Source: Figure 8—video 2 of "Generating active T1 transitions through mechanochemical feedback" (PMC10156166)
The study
The authors build a computer model of neighbour exchange (T1 transitions) between epithelial cells, with feedback between junction tension and myosin, and compare it with live early chick embryos around the start of gastrulation.

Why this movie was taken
It shows the epiblast in front of (anterior to) the forming primitive streak, for comparison with a second movie from the base of the streak. The embryo is from a transgenic chick line with a membrane-targeted GFP (myr-EGFP) in all cells, so cell outlines appear bright in greyscale; no treatment is mentioned. Imaging is by light-sheet microscope. Single panel. Coloured dots are added to mark the centres of some cells for identification; the colours are not said to report anything. Crossed lines are added at individual intercalation events: blue for the direction of junction contraction, red for the direction of extension of the new junction. Images 3 min apart; no clock is printed, and the file repeats frames (about 94 distinct). Scale bar given as 50 µm. Image orientation relative to the embryo axis is not stated.

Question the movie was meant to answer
Do cells here exchange neighbours, in which directions, and does the marked group of cells change shape?

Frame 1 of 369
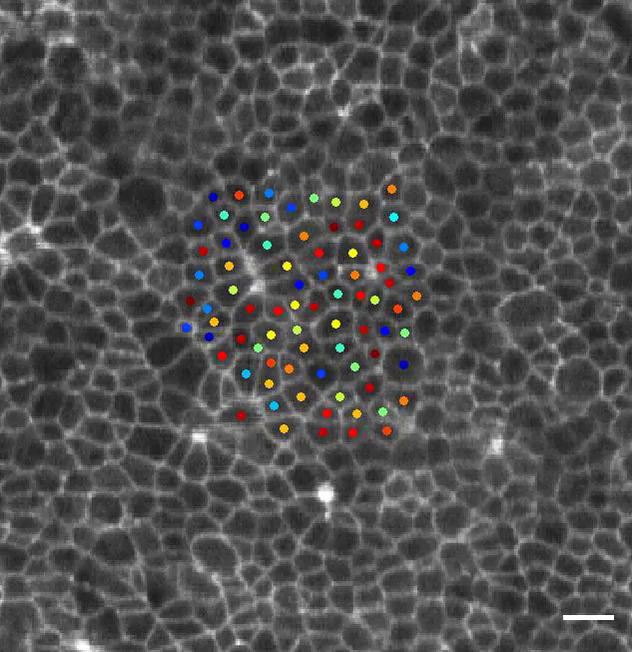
The chick epiblast is an epithelial sheet whose cells are held together by adherens junctions, and membrane-targeted GFP outlines each cell's borders here. Beneath the junctions, actin and myosin II generate tension. In a T1 transition, one junction shrinks until its two cells lose contact, then a new junction grows between the two cells that flanked it. If many exchanges share a direction, the tissue narrows along one axis and lengthens along the other; if directions are mixed, cells can swap neighbours with little net change in tissue shape. In the authors' model, tension and myosin reinforce each other. Myosin is not labelled here, so the movie can test only the geometry: whether junctions ahead of the streak exchange, in which directions, and whether the marked group deforms.

At the start, the sheet is continuous, with cells packed as irregular polygons of widely varying area and no obvious shared elongation. A few enlarged, rounded outlines, including one inside the marked group, are probably cells rounding up for mitosis, since division could also rearrange neighbours. The marked cells, roughly 80, form a compact patch about as long as it is wide, which gives a near-isotropic starting shape. No exchange is marked yet, and one frame cannot reveal junction dynamics.

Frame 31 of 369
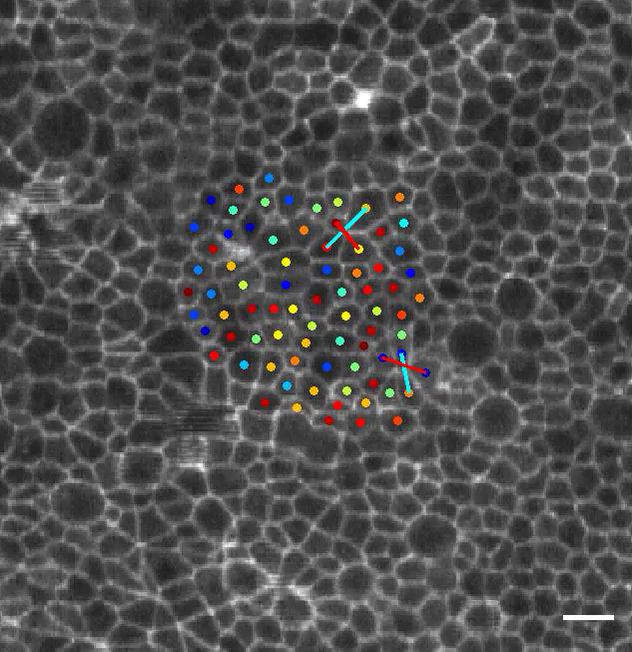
The epiblast has begun exchanging neighbours, but without a common direction so far. Over roughly 21 minutes, five T1 transitions are marked: three have contraction axes that are broadly aligned, one contracts roughly perpendicular to these, and one is diagonal. The last two involve a shared cell, so local contacts can be remodelled repeatedly. Mixed axes should largely cancel, and the marked patch indeed remains about as long as it is wide, though five events are too few to rule out a bias.

The rounded cell in the marked group was mitotic, as suspected: it enlarged, then split into two daughters with a bright interface between them. By the latest frame, about 9 minutes after the daughters first appear, a neighbour has moved between them, and the marked exchange fits the loss of their shared junction. Division therefore created a contact that was quickly remodelled. In other work on chick epiblast, rounding weakens a mitotic cell's contacts, so that other cells can slip between its daughters [PMC7511600]; here, mitotic forces and a still-immature junction probably helped. Myosin's contribution remains unseen.

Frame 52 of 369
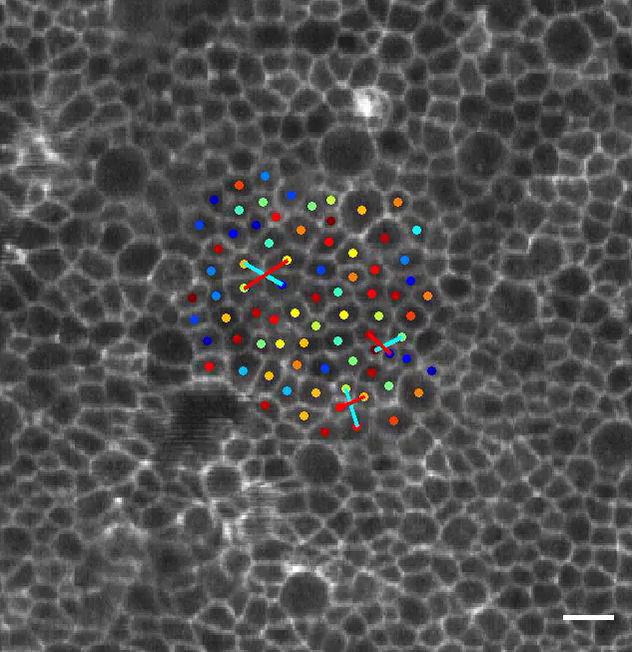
The epiblast is exchanging neighbours faster, still without reshaping the marked group. Over about 16 minutes, at least eight more T1 transitions are marked. Five contract along roughly the axis shared by the first three, two run closer to perpendicular, and one is diagonal. This hints at a weak bias, but the group has not shortened along that axis and remains about as long as it is wide. Opposing exchanges, cell-shape changes and divisions probably offset the bias.

Most events cluster on one flank, several around cells that exchanged earlier, so losing one contact may shift load onto neighbouring junctions and prompt the next. That would suit tension feedback, but neither tension nor myosin is visible.

Cells outside the group continue to round up, and one appears to have split into two daughters, so division remains a likely local trigger. The widening dark area beside the group is probably tissue leaving the imaged surface, since surrounding cells show no wound-like recoil.

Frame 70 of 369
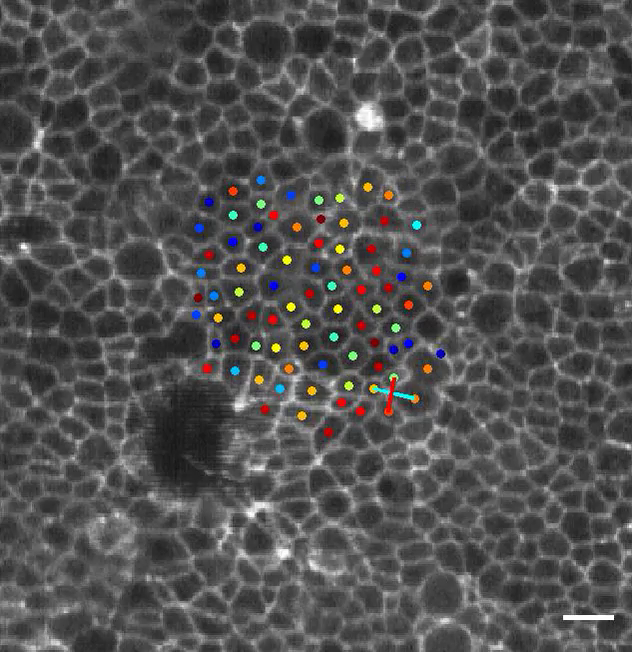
The epiblast keeps exchanging neighbours, now with mitosis closely involved. Three marked cells divide over about 12 minutes, each leaving two daughters with the parent's marker. One parent takes part in a T1 shortly before it rounds up and splits. The last marked exchange involves a daughter that has only just appeared and a neighbour from an earlier T1. Rounding and cytokinesis probably redistribute junction tension, although most other exchanges have no obvious division beside them.

Eight new T1s are marked: three contract along roughly one axis, two roughly perpendicular to it and three diagonally. They now occur on both flanks and in the interior, so the earlier hints of directional bias and clustering weaken. The group remains about as long as it is wide, as expected if local exchanges largely cancel. The dark area shrank and then widened again, which fits tissue moving through the imaged surface better than steady cell loss.

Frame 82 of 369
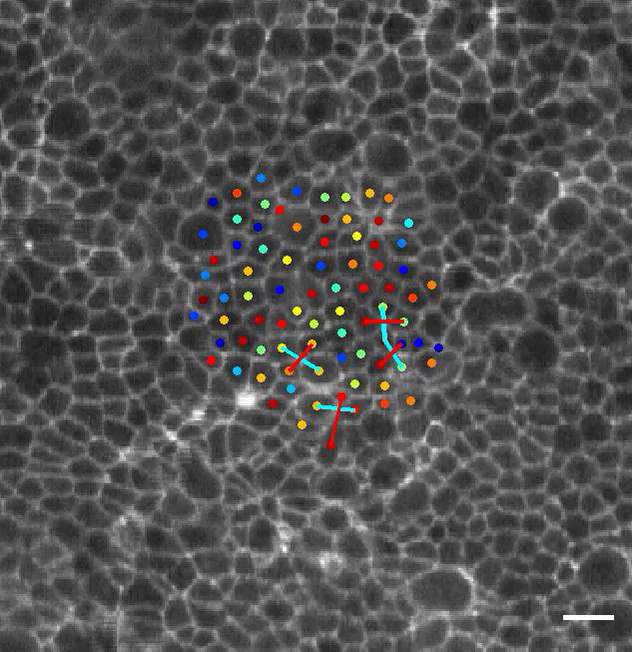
A marked epiblast cell rounds up and divides in about 9 minutes, and neighbour exchanges gather around it. Before division, the parent takes part in four T1s on different sides, swelling visibly at the middle time point. Two daughters then carry its marker, with a bright interface between them. Each daughter stays in one of the parent's last two exchanges; these are marked twice but are probably continuing rather than new events. Below one daughter, two cells move apart as the flanking pair draws together, the geometry expected when a new junction lengthens. Mitotic rounding and daughter separation probably drive some of this remodelling, with neighbours' cortical tension contributing.

Of about eight distinct T1s, four lie elsewhere, including a pair sharing a cell, so division is not needed beside every exchange. Axes remain mixed and the group stays roughly isotropic. Intact cells now occupy the former dark area; its disappearance within minutes argues for a transient imaging or surface-position effect, not cell loss.

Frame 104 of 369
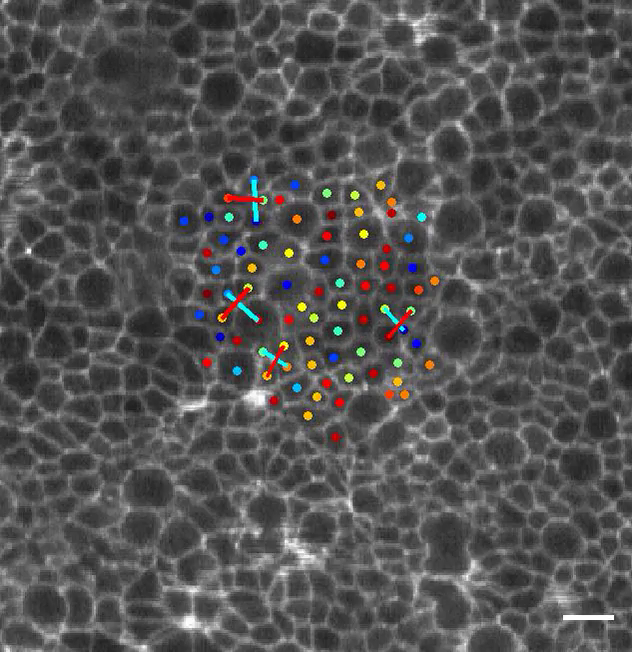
The epiblast continues to turn over its contacts while another marked cell divides, and the group's shape still broadly holds. On the group's flank, a rounded cell takes part in an exchange, then within about 3 minutes splits into two daughters. One is displaced outward; the other enters the next T1 beside it. Further exchanges follow among nearby cells, consistent with division disturbing local contacts, though one preceded it.

About 15 T1s are marked over roughly 15 minutes. Roughly half contract within one diagonal sector, extending a lean already present among the previous two sets, while the rest are spread widely. In one pair, two of the same cells take part in exchanges whose contraction axes are nearly perpendicular, minutes apart. The group's slight excess length along that diagonal has shrunk, from about 1.25 to 1.1 times its width, as biased exchanges should produce, though growth and cell shape may also contribute.

Just outside the group, more cells round up, and one is elongated with a waist, probably cytokinesis. Nearby narrow cells fan toward shared vertices, perhaps rosette-like contacts squeezed by rounding neighbours, although apical contraction could also produce this geometry.

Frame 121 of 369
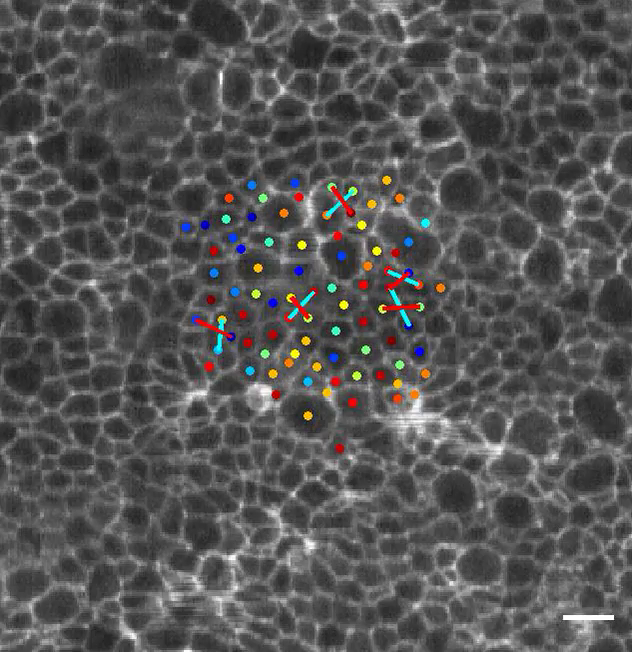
The marked epiblast cells divide three times in about 13 minutes, and exchanges occur on both sides of mitosis. On one flank, a rounded parent already in a T1 splits in two, and one daughter soon joins another T1. Elsewhere in the group, a swollen cell elongates and divides, and one daughter is in a marked exchange as soon as it appears. Rounding and furrow ingression probably load neighbouring junctions, though an exchange away from division shows this is not essential: one cell loses a neighbour on one side, then gains one on the opposite side within minutes. Passing strain between adjacent junctions could explain that, but tension is not reported here.

About ten new T1s are marked; five contract near one axis, three roughly perpendicular and two diagonally. The group has still not visibly narrowed or lengthened, so any small bias is probably offset. Three more marked cells are now enlarged and rounded, probably in mitosis; one took part in an exchange beforehand.

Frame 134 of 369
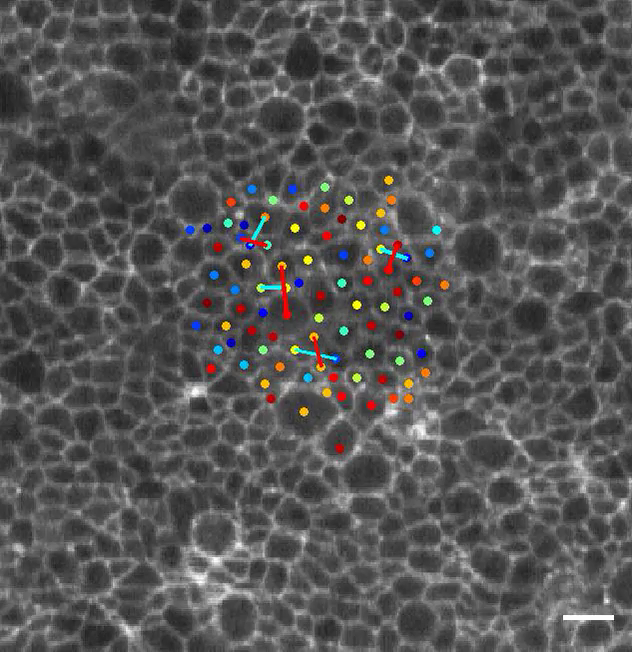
The epiblast keeps trading neighbours as its mitotic cells divide, still without reshaping the marked group. A large rounded cell on the flank, one of the suspected mitoses, splits within about 3 minutes, and both daughters immediately take part in T1s on different sides. Separating daughters probably pull and push several junctions at once. A rounded cell at another edge elongates and divides, but no T1 is marked beside it, so division does not always prompt immediate exchange. Its larger neighbour stays rounded and undivided. An interior cell that took part in two of the new T1s now looks swollen, perhaps entering mitosis.

About 12 T1s are marked over roughly 10 minutes, seven of them in an early burst. Most of those contract near one axis; three of the last four contract roughly perpendicular to it. Successive exchanges therefore probably offset one another, and the group remains about as long as it is wide. Whether myosin follows these shifts cannot be seen.

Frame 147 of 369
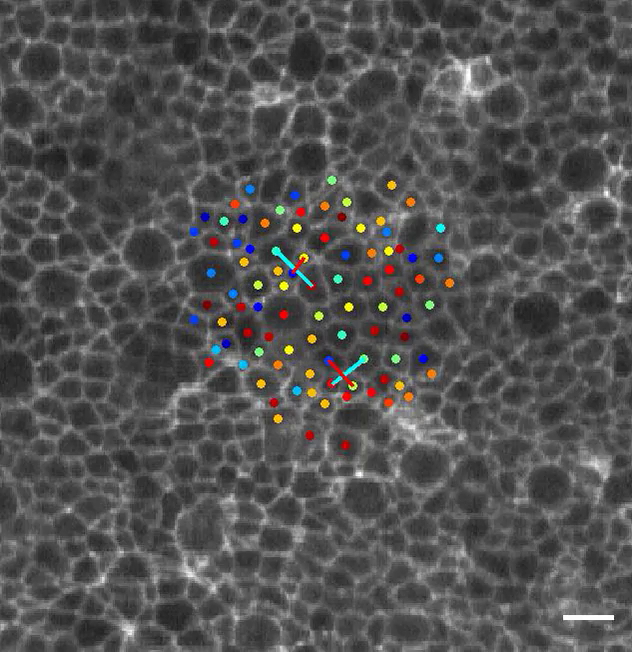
The epiblast keeps dividing while its exchange rate dips. The large rounded cell that lagged behind its neighbour splits within about 3 minutes. A rounded cell below it at the edge stays whole for two more time points, then also divides. No marked T1 includes any of their daughters, which again argues that division does not always prompt exchange, although exchanges with unmarked neighbours might go unscored. Outside the group, another rounded cell appears to divide, leaving a bright interface between its daughters.

Six T1s are marked over about 10 minutes: four together, none at the next time point, then two whose contraction axes are nearly perpendicular. Several reuse cells from the previous set. In one pair sharing two cells, the contraction axis turns by roughly 90 degrees within about 3 minutes, as if remodelling one contact shifted load onto others. Such reversals probably help keep the group nearly isotropic.

The interior cell suspected of entering mitosis has enlarged further but has not divided; a flank cell is now swelling too.

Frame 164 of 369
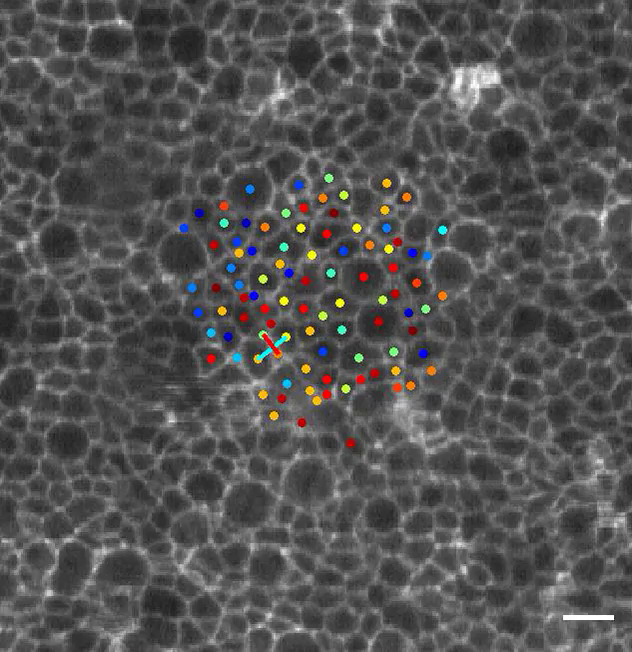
Two of the epiblast's marked cells complete mitosis, and their daughters are soon exchanging neighbours. The swollen interior cell and the swelling flank cell each become a pair within about 3 minutes. One interior daughter enters a T1 at the next time point. About 3 minutes later, a T1 is marked between the two sisters: cells above and below converge as the sisters separate, replacing their new interface, much like the first division followed here. The inward-facing flank daughter joins two successive exchanges. Mitotic forces and an immature sister contact probably favour this remodelling.

Eleven T1s are marked over about 13 minutes, so the earlier dip was brief. Most of the first six contract near one axis; the last five are mixed, two roughly perpendicular to it. One cell loses a neighbour on one side as it gains one opposite, perhaps through strain transfer. The group remains about as long as it is wide, consistent with exchanges offsetting one another. Three more marked cells are now rounded, probably entering mitosis.

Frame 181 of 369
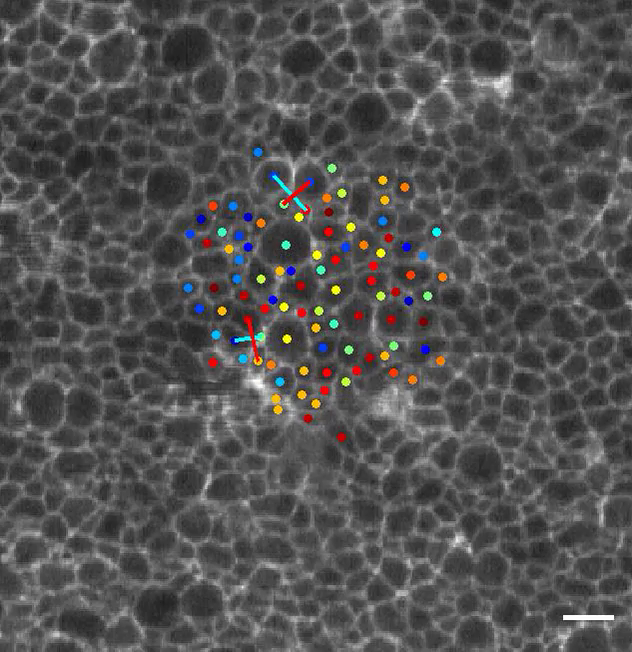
The epiblast's three suspected mitoses are confirmed: all three marked rounded cells divide over about 12 minutes. A fourth cell on the outer edge swells, enters a T1, then splits, and both daughters immediately join another exchange across a deep cleft. One daughter of an earlier division is displaced outward while its sister enters exchanges. The first interior pair remodels fastest: both daughters are in T1s at once, and within about 6 minutes the sisters lose contact as their flanking neighbours meet, the third clear case of a new sister junction being replaced.

Away from an obvious division, one interior cell advances between its neighbours, gaining two contacts ahead and then losing one behind, so successive T1s can carry individual cells through the sheet.

About 18 exchanges are marked, nearly as many contracting perpendicular to the commonest axis as along it. The group still looks near-isotropic, but it began slightly longer along one axis and is now slightly longer along the other. The surrounding epiblast has meanwhile narrowed by almost a fifth and lengthened by about a tenth along those same axes. A slow, tissue-wide deformation is therefore under way that mixed exchanges do not cancel. Two more interior cells have swollen, probably entering mitosis.

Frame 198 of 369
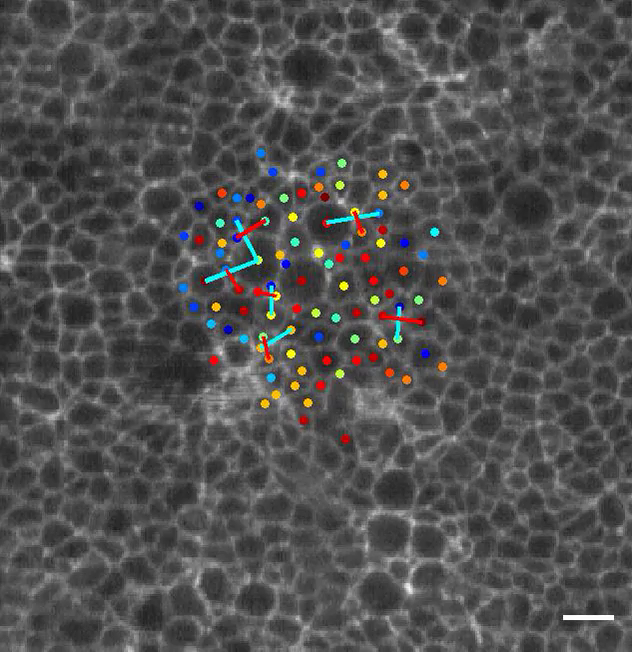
Mitosis again remodels the epiblast through both rounding and division. The two swollen interior cells divide at different times. One becomes two daughters within about 3 minutes, and both enter T1s at once; at the next time point their sister junction is marked as being lost, with flanking cells converging between them. This is the fourth such case. The other parent elongates before splitting, and one daughter loses a neighbour about 3 minutes later.

That loss also involves a cell still rounding up, which gains contacts on two sides; another swollen cell gains a neighbour nearby. Cortical stiffening and expansion during rounding probably spread these cells against new neighbours before any furrow forms. A third swollen cell shows no marked exchange.

About 13 T1s come in bursts, with none at one time point between. Contraction axes run in many directions, so opposing exchanges still largely offset and the group stays near-isotropic. Myosin's part remains unseen.

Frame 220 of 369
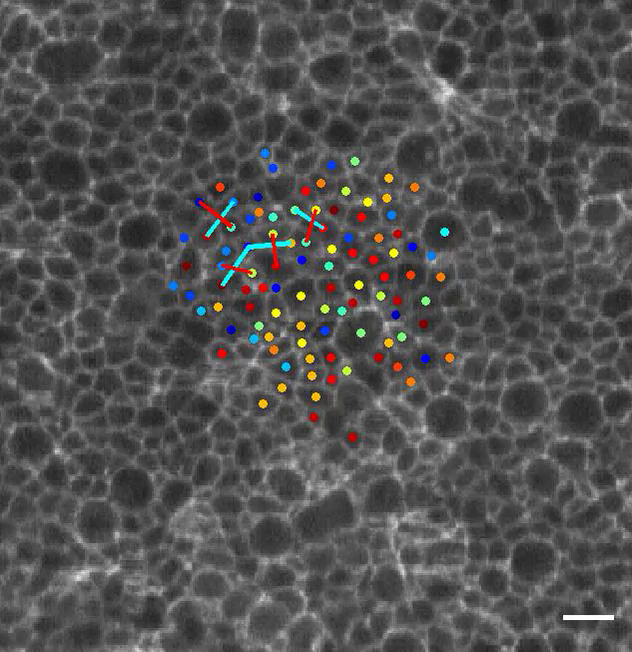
The epiblast remodels more slowly at first, then in another burst, with mitosis close to many of the exchanges. During the initial lull, the rounded cell seen spreading against new neighbours divides, and so does a swollen cell beside it. About 6 minutes later both sister pairs lose their shared junction at the same time point, the fifth and sixth such cases. A cell on the flank also divides, and within about 6 minutes a daughter is in a T1. One interior cell gains a neighbour while it rounds, then stays large and undivided, so rounding alone can accompany exchange before any furrow forms.

The cell that slips between one of these sister pairs keeps moving inward: it gains a neighbour on that side, loses one on the outward side, then gains two more within about 6 minutes of the first. Serial T1s are probably carrying it into the space opened by the separating daughters, perhaps helped as each exchange shifts load to the next junction; tension is unmeasured.

Ten T1s are marked over roughly 15 minutes. Four contract near one axis, one roughly perpendicular and five diagonally. The group's outline remains about as long as it is wide, so these exchanges produce no visible directional change in it.

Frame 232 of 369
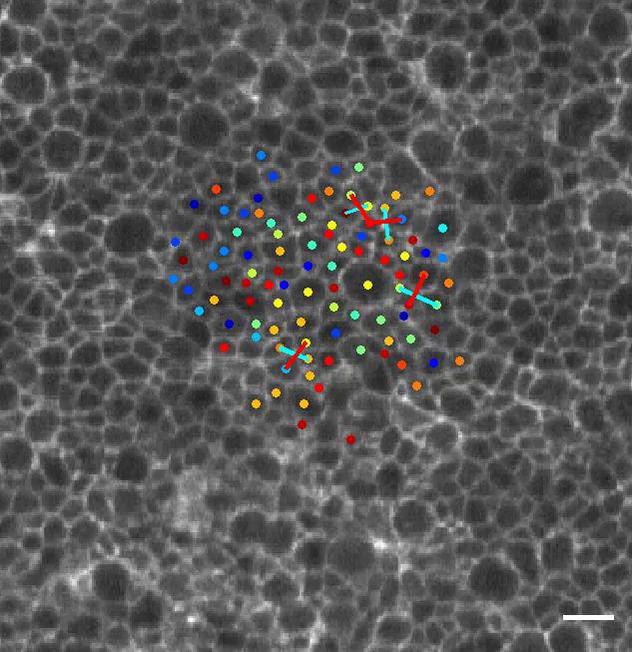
The epiblast now links exchange to mitotic swelling more clearly than to furrowing. The large rounded interior cell left undivided earlier splits within about 3 minutes; its daughters stay side by side and enter no marked T1 for the next two time points. Next to them another cell swells for about 9 minutes into a large round outline, almost certainly entering mitosis. Its outward-side neighbour gains two more peripheral neighbours about 6 minutes apart, and both new contacts form roughly tangential to the swelling cell. Rounding probably compresses surrounding cells radially and stretches them around its rim.

Away from this, one flank cell, a daughter of a recent division, loses three neighbours at a single time point as the cells around it meet one another, so connected junctions can remodel almost together.

Eleven T1s come as six, one, then four. Most contract within a broad sector around one axis, with only two roughly perpendicular. The group has nevertheless begun to lengthen along that very axis, to about 1.2 times its width, the opposite of what these contractions would produce. Cell-shape change, division or strain shared with the surrounding epiblast, which is lengthening the same way, must therefore outweigh them.

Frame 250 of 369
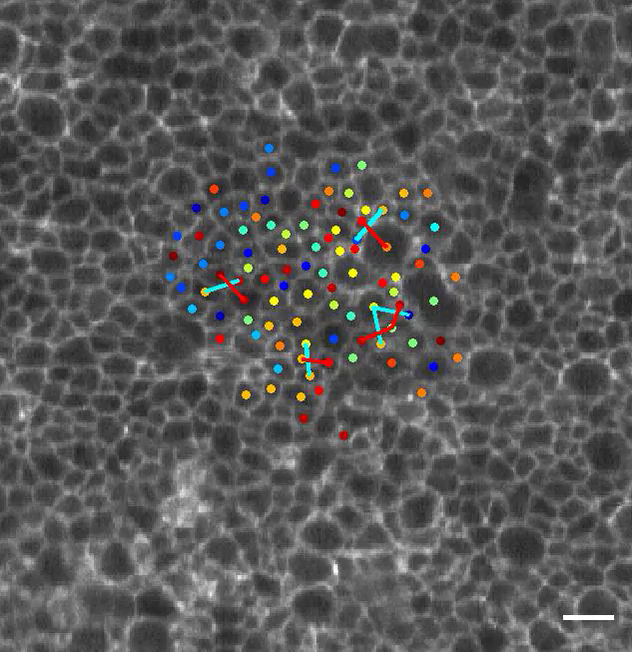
The epiblast's predicted interior mitosis is confirmed, and it remodels contacts before, during and after division. The swollen cell gains one neighbour, then becomes two daughters within about 3 minutes. One daughter gains two contacts as it appears, and about 6 minutes later the other gains two as the cell between it and them loses two of its own neighbours. Swelling and daughter separation probably push these cells between their neighbours. No marked exchange separates these sisters, so replacement of a sister junction is not inevitable.

Two nearby cells swell into large, undivided outlines, probably entering mitosis. One gains two contacts as it enlarges, then loses one once rounded. Between them, a smaller cell loses one neighbour and gains two over successive time points, the last of these being the other swollen cell, perhaps because it is squeezed by both.

About 17 T1s are marked over roughly 12 minutes. Most contract within a broad sector, with about three roughly perpendicular. The group stays about 1.2 times as long as it is wide, so the elongation it recently gained has been kept. Exchanges on the opposite flank have no obvious division beside them.

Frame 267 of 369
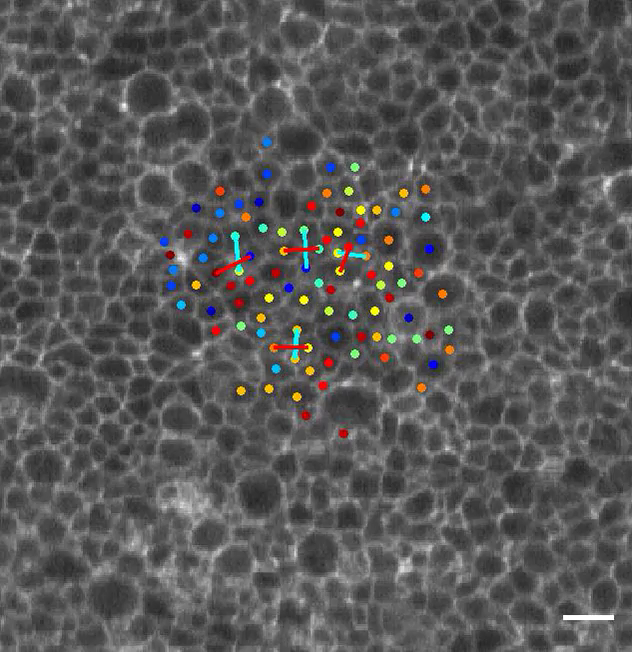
Both suspected mitoses in the epiblast are confirmed, and the daughters again gain neighbours. Both swollen cells split within the same 3 minutes. About 3 minutes later, the inward daughter of one meets a new neighbour as the two cells between them part. The inward daughter of the other makes a similar contact about 6 minutes after that. Daughter separation probably drives these cells between their neighbours. Another marked cell nearby is now large and rounded.

On the opposite flank, with no obvious division beside it, one cell loses a neighbour, then gains two within about 9 minutes, shifting slightly outward. In the interior, two exchanges about 6 minutes apart share two cells but contract nearly perpendicularly.

Twelve T1s are marked as four, two, two and four. Contraction axes divide about evenly between two broad, roughly perpendicular sectors, so the previous bias has not persisted. The group nonetheless remains about 1.2 times as long as it is wide, so its elongation does not depend on a current bias in the marked exchanges.

